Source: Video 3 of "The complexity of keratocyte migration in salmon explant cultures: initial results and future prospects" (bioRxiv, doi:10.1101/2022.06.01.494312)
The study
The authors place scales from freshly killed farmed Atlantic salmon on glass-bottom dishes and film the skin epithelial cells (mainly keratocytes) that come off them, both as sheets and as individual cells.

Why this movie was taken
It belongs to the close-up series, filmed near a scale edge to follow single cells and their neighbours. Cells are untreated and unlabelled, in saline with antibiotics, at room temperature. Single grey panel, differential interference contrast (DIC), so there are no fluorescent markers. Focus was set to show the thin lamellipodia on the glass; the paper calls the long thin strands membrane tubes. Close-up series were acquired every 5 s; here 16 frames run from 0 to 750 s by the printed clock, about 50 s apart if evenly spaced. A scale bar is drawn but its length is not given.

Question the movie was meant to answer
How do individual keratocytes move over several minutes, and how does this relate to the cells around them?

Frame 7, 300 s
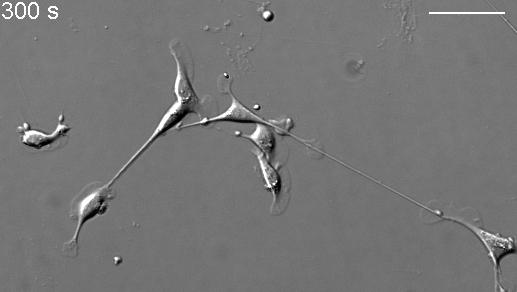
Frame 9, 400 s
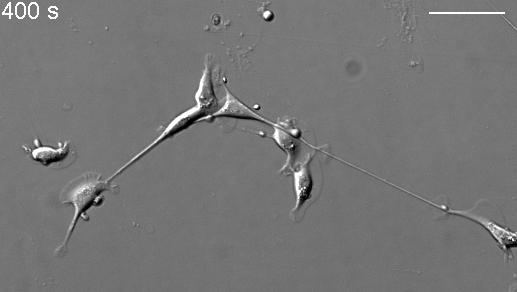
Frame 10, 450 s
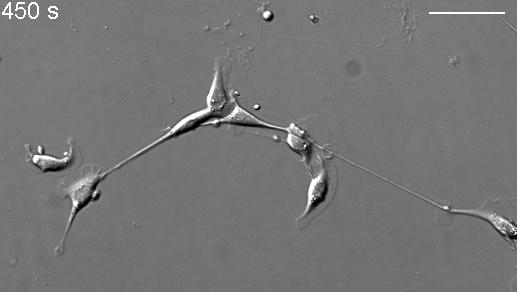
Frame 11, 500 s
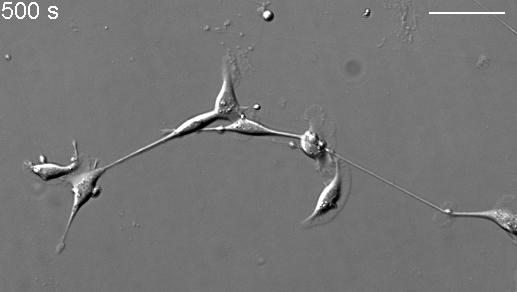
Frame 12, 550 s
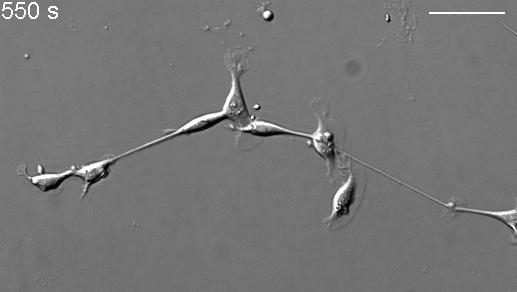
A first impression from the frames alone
The spindle's stalked fan captures a loose particle and hauls it back to the cell body. The notes treat the 'bead-tipped process' as the cell's own structure, but the bead looks like an outside particle. A round particle sits still on the glass from 0 to 250 s while the spindle's fan grows toward it. At 300 s the fan reaches it and it shifts slightly. The fan then fades and the particle sits at the tip of the thin stalk (350-400 s). It is drawn back to the body by about 500 s and carried on to the junction with the pair's upper cell by 700-750 s. This resembles a natural bead assay: a lamella binds cargo and pulls it rearward, probably by retrograde actin flow or process retraction. It also gives another possible reason for the fan's loss, contact with the particle, besides contact inhibition by the approaching pair. Skin keratocytes elsewhere are reported to take up particles, but uptake is not visible here.

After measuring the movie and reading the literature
Fish skin cell picks up a loose particle
In one filmed event, a thin arm of a salmon skin cell reaches a tiny particle stuck on the glass, which comes loose and travels back to the cell as the arm shortens, much like a cleaning behaviour already described for these cells.

Two limits first. The test that would settle cause, whether contact precedes the first movement, needs the original 5 s frames and could not be run. The test meant to prove that it is the same particle was inconclusive: its contrast stays constant, but the bead on another cell's process looks the same. What follows rests on one event.

Skin keratocytes crawl with thin fans of membrane. Here a spindle-shaped cell held between neighbours raises a narrow stalk ending in a small fan, and the first reader proposed that the fan catches a loose particle and hauls it home. The event is there. The particle, about 2 um wide, is immobile to within 0.1 px for 250 s. In the interval in which the fan arrives, its site empties and a bead appears 5 px away on the fan's far edge. That bead sits at the stalk tip at 350-400 s, reaches the body by 500 s and is followed with falling certainty to the junction with the neighbour at 700 s. Background shift is at most 0.2 px. I put the same-particle reading at about 85%.

The proposed mechanism fares less well. The first step is outward, with the advancing fan. A second particle also shifts outward, by 3.5 px, when another cell's fan arrives at 750 s, while a reference bead shifts 0.1 px; earlier, beside the spindle's own protrusion, it moved only about 1 px and was not taken. The inward journey starts after 400 s and accompanies shortening of the stalk from about 15 px to about 1 px (by eye). Process shortening is therefore the better inference; rearward actin flow between 300 and 350 s, and help from the neighbour's lamella, remain open. Particle contact as the reason for the fan's loss is unlikely: the fan is present at 350 s, and in Video 5 a fan keeps a far larger particle to 750 s.

Of five other movies opened, one, Video 5, clearly repeats particle collection; Video 6 has a possible thread-towed bead; three show no case or cannot test it.

The finding is not new in kind. The source's Fig. 4 legend reports a cell "collecting and transporting along a large particle", though no figure or text mentions this smaller event. Trout skin cells move bacteria along the lamellipodium to the body and take them up (PMC3360773), and salmon keratocytes are reported to engulf plastic particles (PMC12462119). Uptake is not visible here. What remains is one example of capture by a stalked process.

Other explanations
1. The particle leaves and the cell forms or already carries its own bead (about 12%). For: a bead on another process has the same contrast; match drops on contact. Against: vacancy and new bead fall in the same interval, 5 px apart; no bead on this fan in frames 1-6; debris in the medium drifts right without disturbing P1, whereas the bead is to the left.

2. Retrograde actin flow as main transport (about 20%). For: the bead goes from fan edge to fan base between 300 and 350 s, and coated beads on fibroblast lamellipodia do this (PMC5299216). Against: the first step is outward and the bead waits at the tip until the stalk shortens. Not tested: no inhibitor or flow data.

3. The neighbouring pair's upper cell contributes to the inward pull (about 10-15%). For: its lamella is at the stalk from about 400 s and the bead ends at their junction. Against: displacement came earlier. These contributions can coexist.

4. Particle contact causes the fan's loss (about 10%). Against: fan present at 350 s; in Video 5 a fan carries a much bigger particle to 750 s, 1 of 1.

5. Stage drift or repeated frames: excluded.

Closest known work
Nearest opened: PMC3360773 (passages). Rainbow trout skin epithelial cells: bacteria touching the leading edge attach, move along the lamellipodium to the cell body and are internalized; latex beads are internalized; wild-type bacteria are mostly pushed aside. Same: contact, binding, transport to body. Differs: ordinary single cells, added particles, uptake shown, no stalked process.

Source preprint Fig. 4 (opened): same culture, a fan collects and carries a large particle, which stays in the fan.

PMC12462119 (opened, passages): states that salmon skin and corneal keratocytes engulf plastic particles of 400 nm to 10 um; cites Asbakk and Dalmo 1998, "Atlantic salmon epidermal Malpighian cells - motile cells clearing away latex beads in vitro" (title only, not opened).

PMC5299216 (opened, passages): coated beads carried rearward on fibroblast lamellipodia, mainly by actin polymerization.

PMC13247071 (opened, passages): salmon keratocyte membrane tubes; no outside-particle capture in the passages read.

PMC6032007 (not opened): teleost receptors and filopodial target capture.

Left as new: only the form, one stalked side process that brings a particle in as it shortens.

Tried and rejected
Could not be run: 5 s timing of contact against first movement, inhibitors, z-stack or membrane dye.
Came out against: contrast and size as proof of identity (another process's bead matches); whole-frame template matching also scores other debris 0.65-0.8.
Corrected: I first wrote that the granular debris stays largely in place; measured, its left half is clearly altered (0.46 against 0.90 in untouched debris), so fan passage may shift other material too.
Rejected: stage drift and repeated frames; particle-caused fan loss. Centroid tracking of P1 failed from about frame 10 and was replaced by seeded matching, weak after frame 10.

